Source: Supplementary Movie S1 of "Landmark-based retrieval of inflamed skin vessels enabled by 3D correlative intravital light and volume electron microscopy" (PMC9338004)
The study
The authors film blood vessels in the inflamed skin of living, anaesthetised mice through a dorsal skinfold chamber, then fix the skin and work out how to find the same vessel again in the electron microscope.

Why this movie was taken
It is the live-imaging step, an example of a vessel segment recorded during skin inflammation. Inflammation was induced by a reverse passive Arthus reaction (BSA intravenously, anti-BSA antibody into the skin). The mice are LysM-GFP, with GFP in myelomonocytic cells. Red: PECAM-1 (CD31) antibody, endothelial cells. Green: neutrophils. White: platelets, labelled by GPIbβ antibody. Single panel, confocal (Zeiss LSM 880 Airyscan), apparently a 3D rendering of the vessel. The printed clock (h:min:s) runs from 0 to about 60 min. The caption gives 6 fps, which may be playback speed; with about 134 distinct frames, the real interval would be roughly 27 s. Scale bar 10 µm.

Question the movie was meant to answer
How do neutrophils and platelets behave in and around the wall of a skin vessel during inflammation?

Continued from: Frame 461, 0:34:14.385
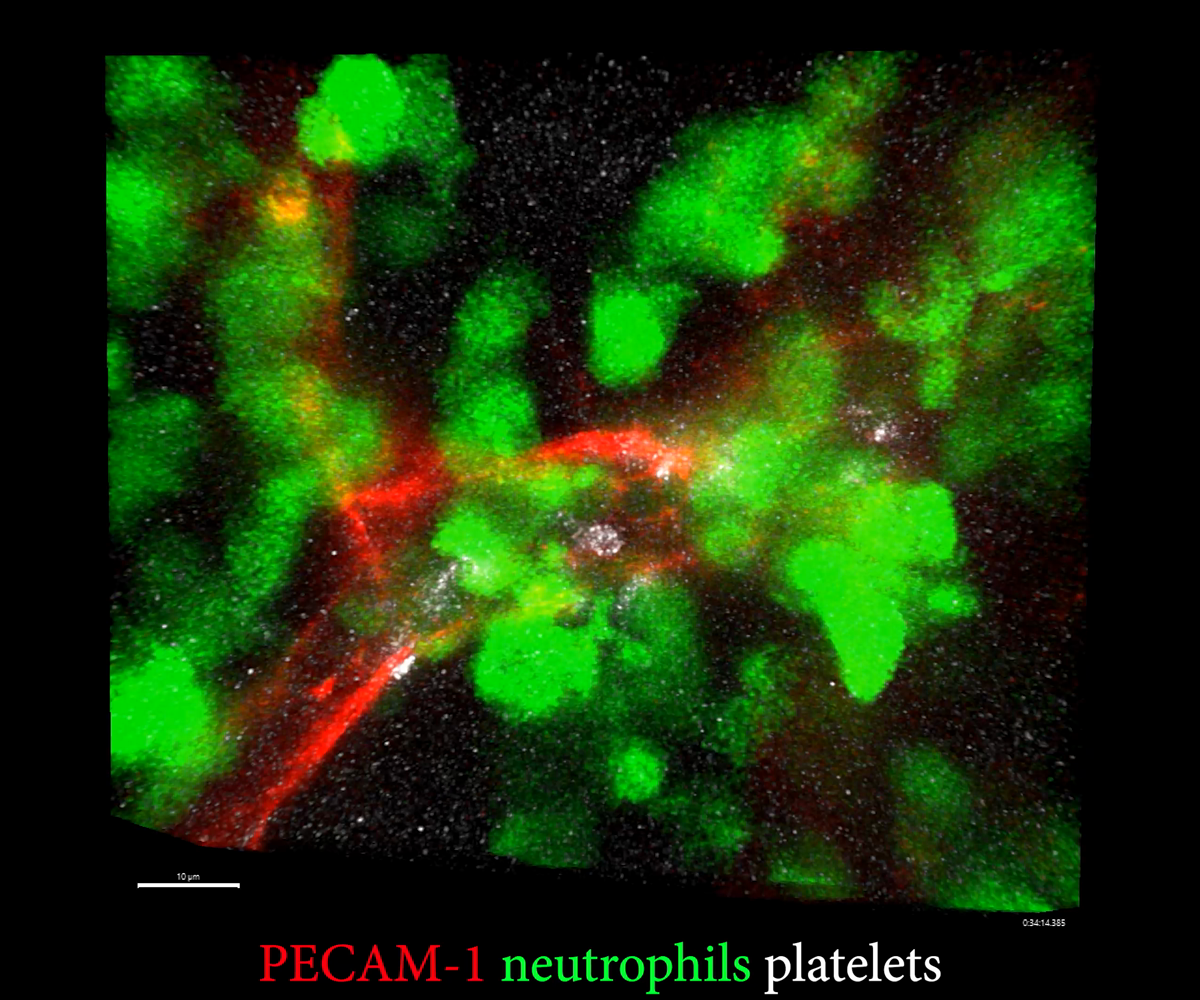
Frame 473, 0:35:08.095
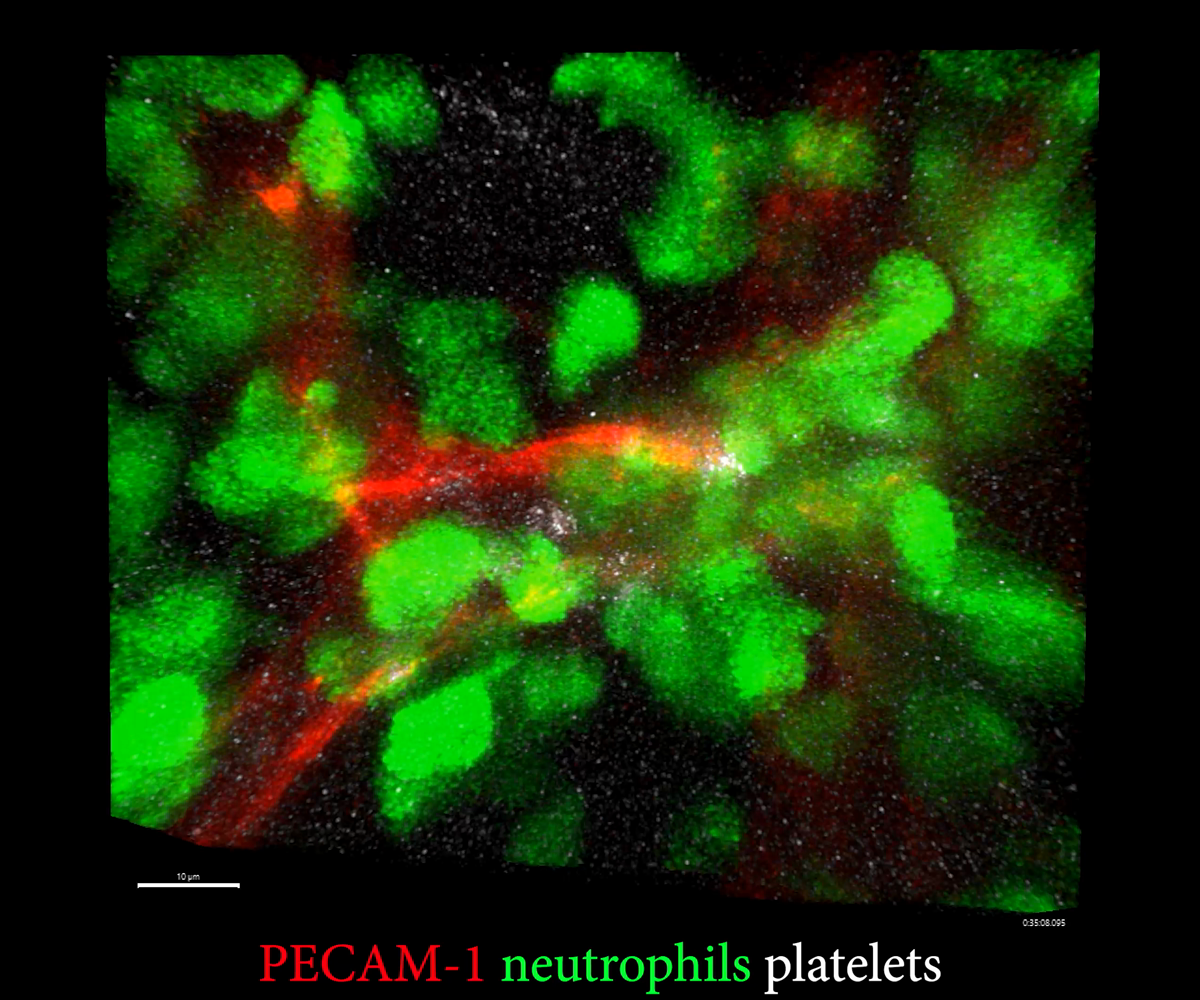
The leukocyte that came through the opposite wall now migrates away, the strongest support yet for completed exit. By 34:41 its GFP-positive body has polarised away from the vessel, leaving a tapered rear toward the PECAM-1 line. By 35:08 it lies clear, trailing a short tail, about 11 µm from its earlier position. That is roughly 13 µm/min, which fits a neutrophil pulling its rear free, probably by myosin contraction. A smaller GFP-positive cell still overlaps the wall near the departure site, so another could be following, or merely crawling there.

Beyond the branch's far wall, the bright wedge breaks into separate cells, so the convergence I favoured was brief. A GFP-positive cell stretches along the side branch, though two aligned cells could look similar.

Platelets condense between the upper wall and a leukocyte at the branch point. The luminal patch shifts or is replaced, while the one on the lower arm's wall persists, making adhesion there longer-lived than I suggested.

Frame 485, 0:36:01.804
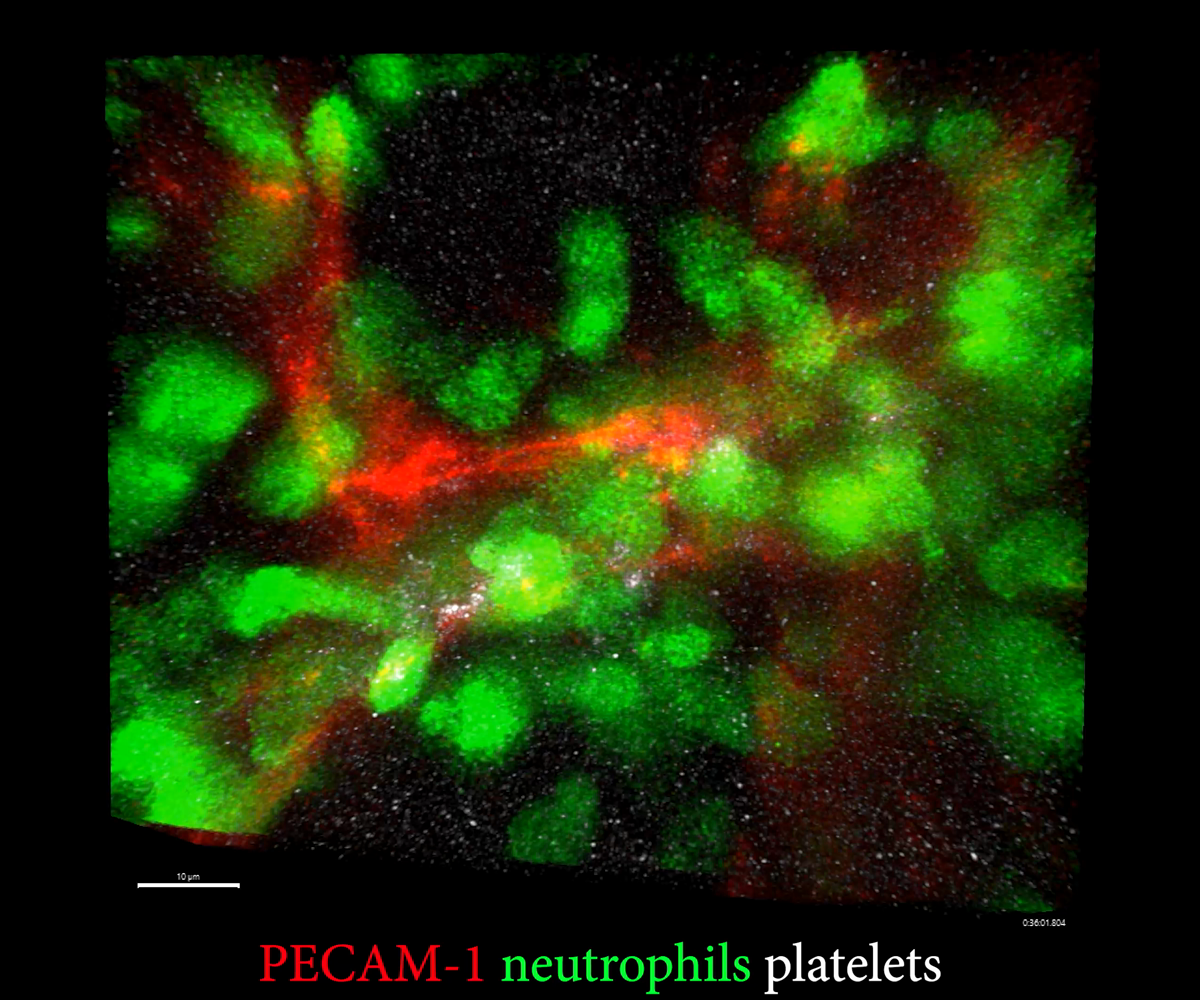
Leukocytes inside the opposite junction now spread into its lower arm, and one probably leaves through that arm's far wall. The rounded GFP-positive cell at the junction at 35:08 gives way by 35:35 to a broad, lobed mass over the arm. By 36:01 this has resolved into an elongated cell, its bright front outside the vessel and its thin rear still pointing into it, and a small oval cell on the near wall. The first shape fits a neutrophil pulling its rear through the endothelium; cells overlapping in projection could look similar.

The leukocyte I described as migrating away barely advances, then rounds up about 4 µm from its earlier position, so that departure was only brief.

Platelets condense at the main segment's lower wall, then extend along PECAM-1 between two leukocytes that also carry GPIbβ signal. This fits platelets bridging endothelium and leukocytes, still without occlusion. At the branch point, the GFP-positive cell along the side branch shortens, then is lost from view, by retraction or a depth change.

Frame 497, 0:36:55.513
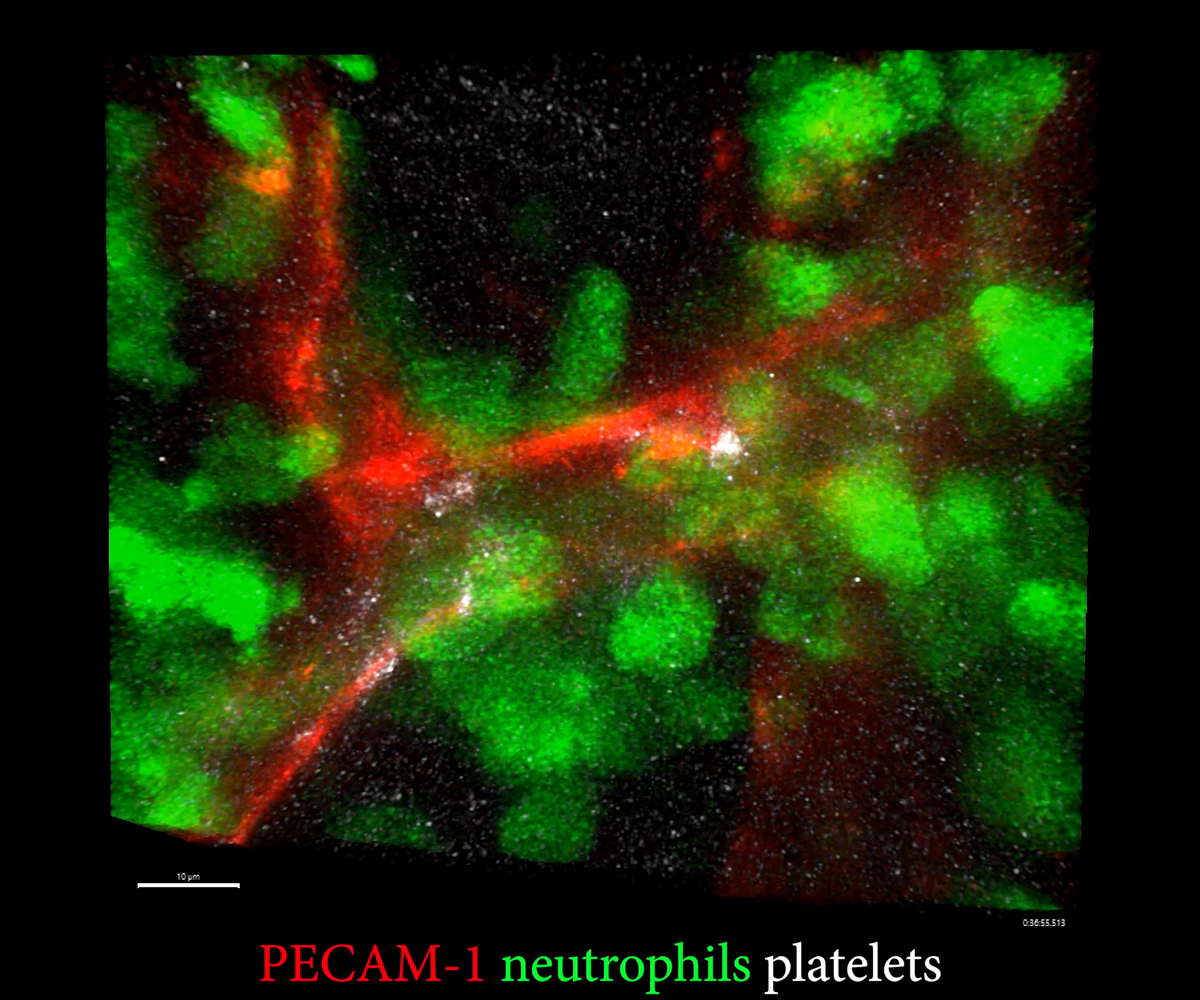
A leukocyte now finishes leaving the lower arm of the opposite junction, supporting the exit I proposed. By 36:28 its GFP-positive body stretches into the tissue while a thin tail still reaches the arm. By 36:55 the tail is free and the rear lies about 8 µm farther out, a neutrophil-like speed near 18 µm/min that fits myosin-driven rear release. A second lobe at 36:28 suggests another cell may be alongside.

The small oval cell disappears from the near wall by 36:28, but platelets remain along the PECAM-1 line there, so endothelium probably holds them. Its fate is unclear. The neighbouring leukocyte flattens along the main segment's lower wall, with platelets at the contact, consistent with firmer adhesion or crawling.

At the branch point, a platelet-covered leukocyte fades from view while platelets condense at the upper wall, without visible occlusion. PECAM-1 now forms a longer line there, probably uncovered as overlying cells move, though a depth shift could contribute.

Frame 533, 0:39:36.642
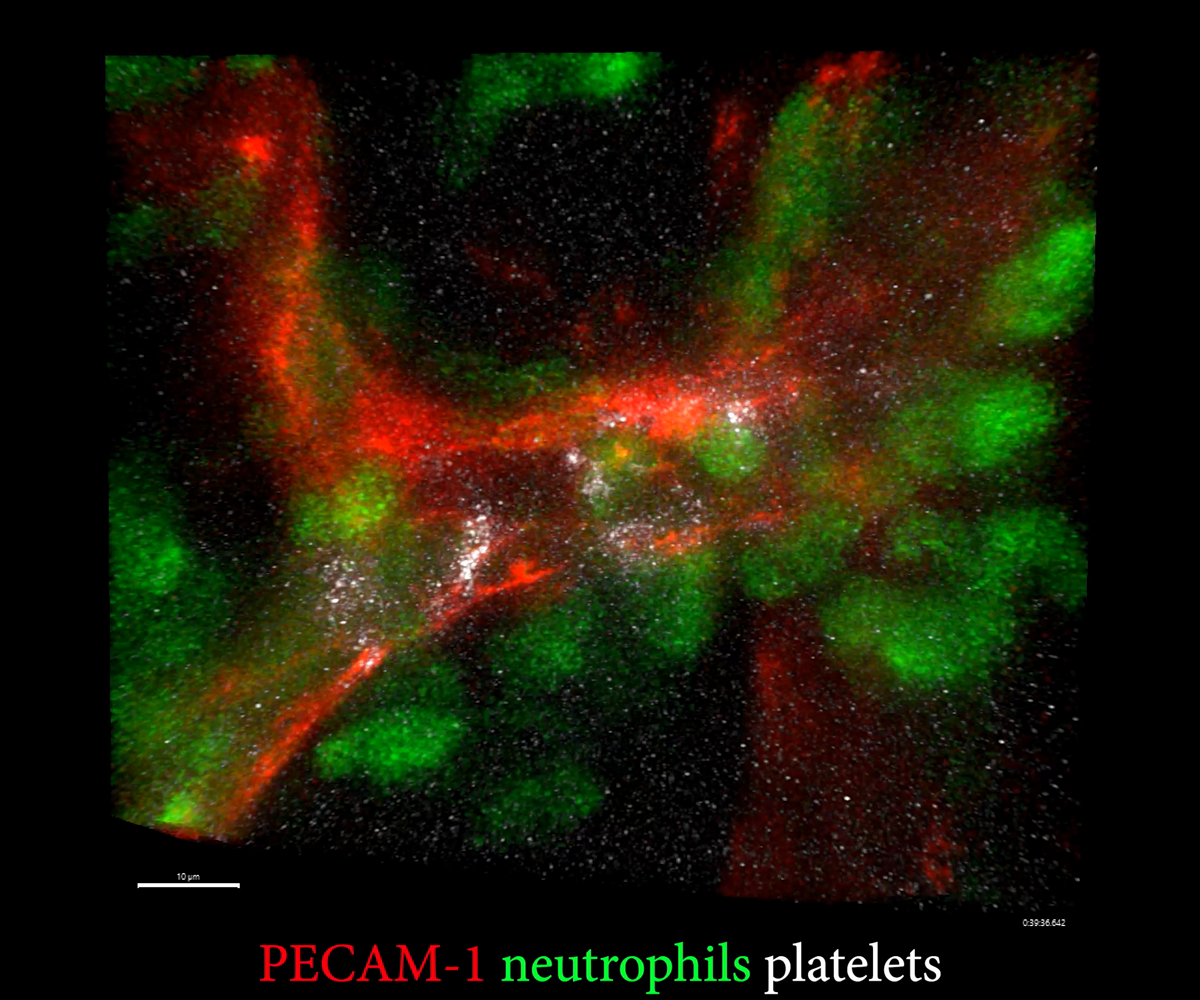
Platelets now accumulate most strongly at the opposite junction, but remain loosely held. After the neighbouring leukocyte shifts toward the branch by 37:22, GPIbβ signal stays on the lower wall, supporting endothelial anchoring. By 38:16 platelets form a band across the mouth of the lower arm, beside a thin, stretched GFP-positive cell that is probably crawling. The band splits into two compact foci by 38:42; the one near the far wall is gone by 39:09, and a diffuse patch appears in that arm by 39:36. Such rapid remodelling argues against a stable occlusive thrombus.

At the far wall, a GFP-positive cell overlapping PECAM-1 bulges outward and lies mostly outside by 38:42, yet by 39:09 a cell again overlaps the wall. This fits incomplete or reversed exit, although another cell could have replaced it.

Below the main segment, the leukocyte mass breaks into separate, sparser cells, consistent with dispersal, though general GFP dimming may exaggerate the loss. At the branch point, platelets gather around a rounded leukocyte, suggesting renewed platelet–leukocyte adhesion.

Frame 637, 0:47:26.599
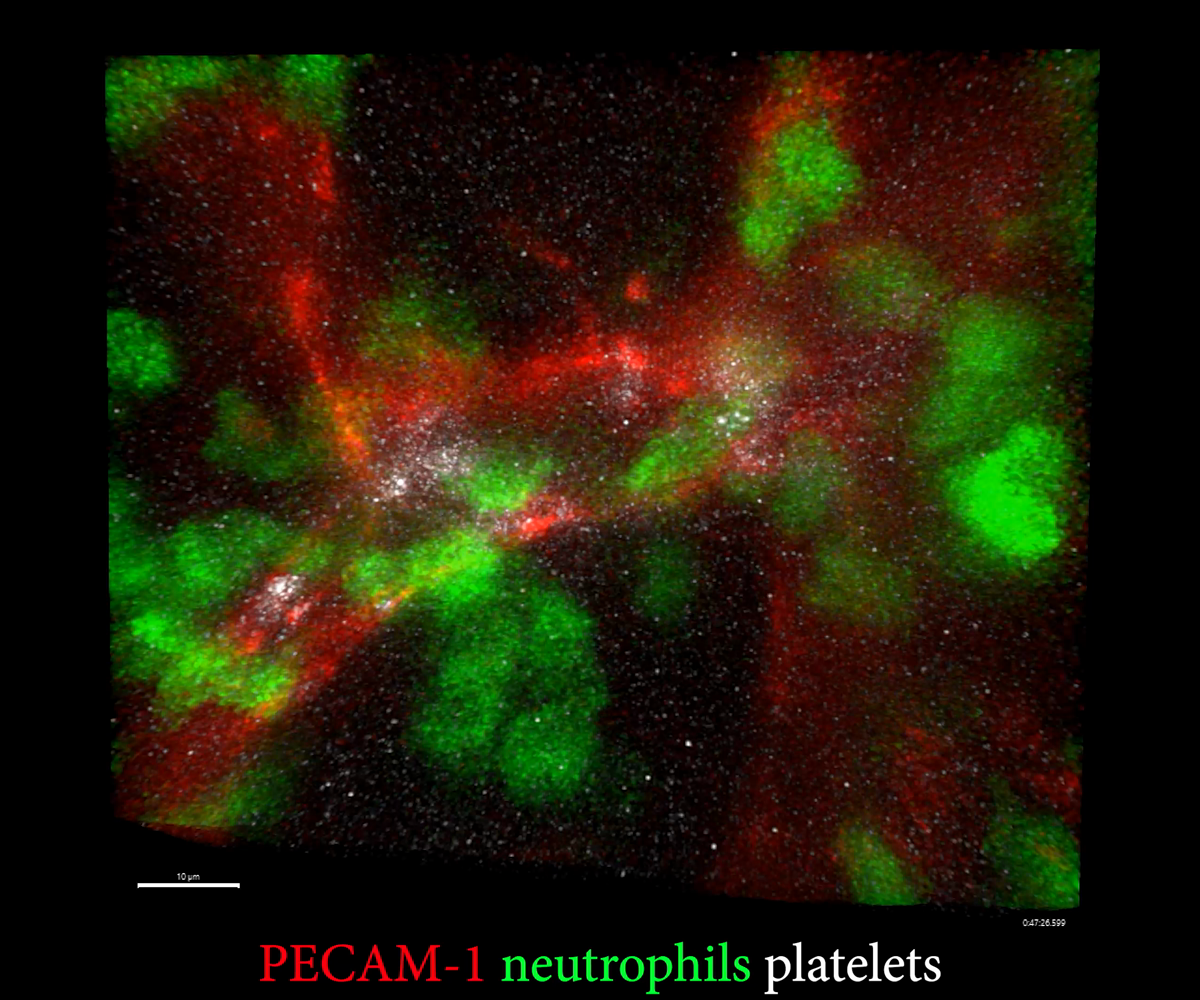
Leukocytes and platelets now concentrate around the opposite junction, but the sudden gain in leukocytes is probably mostly visibility. GFP-positive cells fade until 43:11, then cover about seven times more area throughout vessel and tissue one recording step later, while PECAM-1 hardly changes. As at 28:25, a depth or brightness change is likelier than recruitment everywhere at once, so the dispersal I described below the main segment was probably partly lost signal.

At the junction's lower wall, GFP-positive cells repeatedly overlap the PECAM-1 line from 43:31. A rounded cell about 12 µm across covers it at 46:12; by 47:26 GFP-positive bodies lie on both sides, with a lobed group in the adjoining tissue. This fits a repeatedly used exit site, but no single crossing can be followed, and tissue cells could be gathering there.

Platelets near this wall shift into the junction by 43:31, spread over its lumen by 44:45, shrink by 46:12 and spread again by 47:26, while a separate dense patch re-forms in the lower arm. Bright GPIbβ signal now covers about 125-150 µm² of the view, against roughly 40-60 µm² at 25-30 min. The vessel therefore holds more platelets than before, probably through activated endothelium and leukocytes, still without a visible occlusive thrombus.

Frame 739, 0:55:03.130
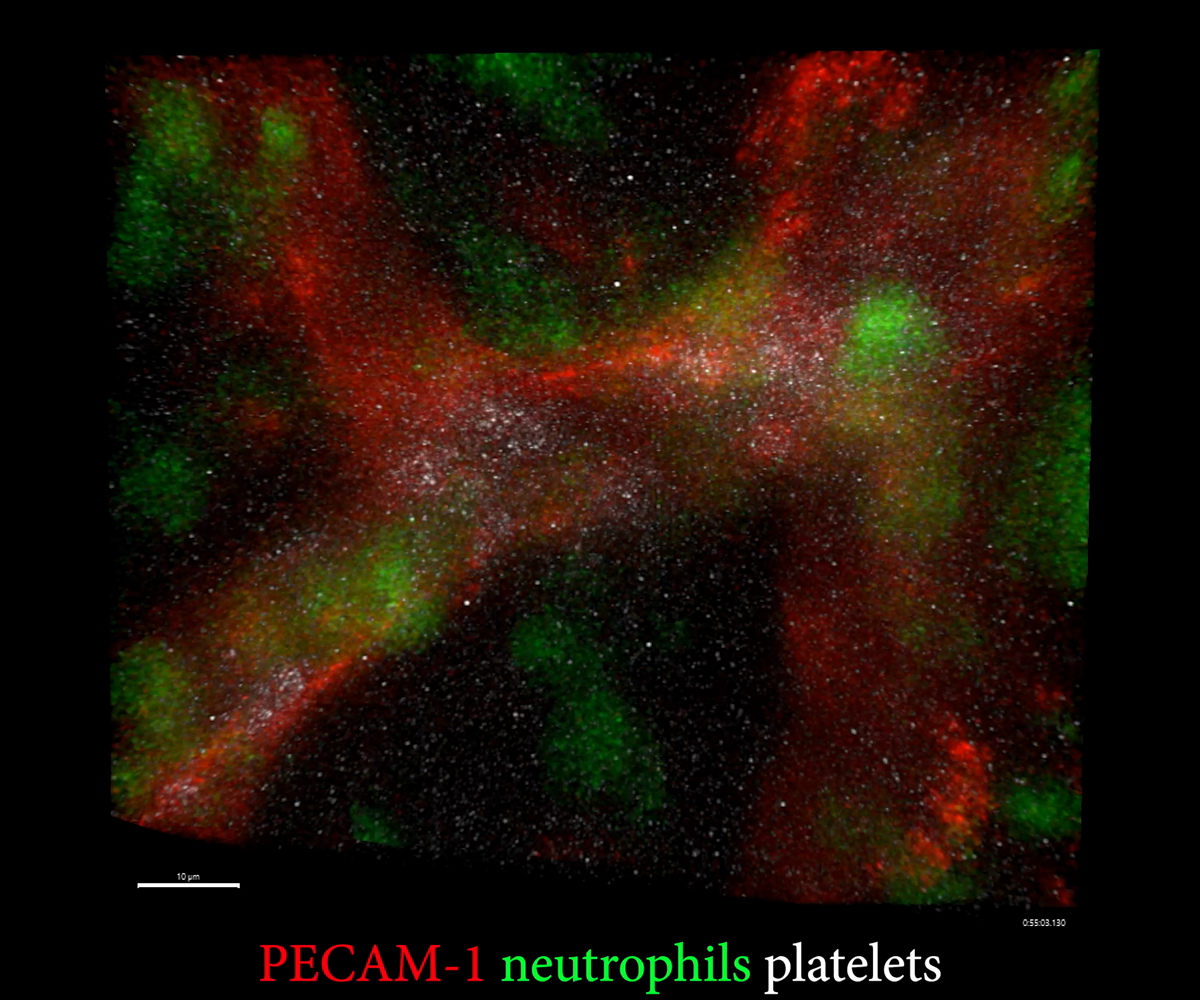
A leukocyte now leaves through the lower arm's outer wall in the most continuous exit so far, while others spread within the arm. At 48:33 two GFP-positive cells overlap the PECAM-1 line, one near the junction and one farther down. At 49:14 about three quarters of the farther cell overlaps PECAM-1; this falls to half by 49:41, a tenth by 50:34, when only its tip touches the end of a bright PECAM-1 stretch, and none by 51:01. The body keeps its size and shifts about 9 µm, near 5 µm/min. That is slower than free tissue cells, as expected while squeezing through the wall, although crawling off the outer surface could look similar. PECAM-1 looks continuous there by 51:28, so any opening was small or resealed quickly.

Elongated GFP-positive bodies then occupy the arm at 51:14 and 52:28, and again at 55:03, largely bounded by PECAM-1, so crawling or retention continues beside exit.

Platelets condense at the junction by 49:54, form a dense focus on the lower arm's wall by 52:48, line the main segment's lower wall by 52:28-53:42, then appear diffuse over the lumen by 55:03, still without visible occlusion. Those at the branch point persist, though less compactly.

Tissue leukocytes become sparser, but general GFP dimming exaggerates this loss.

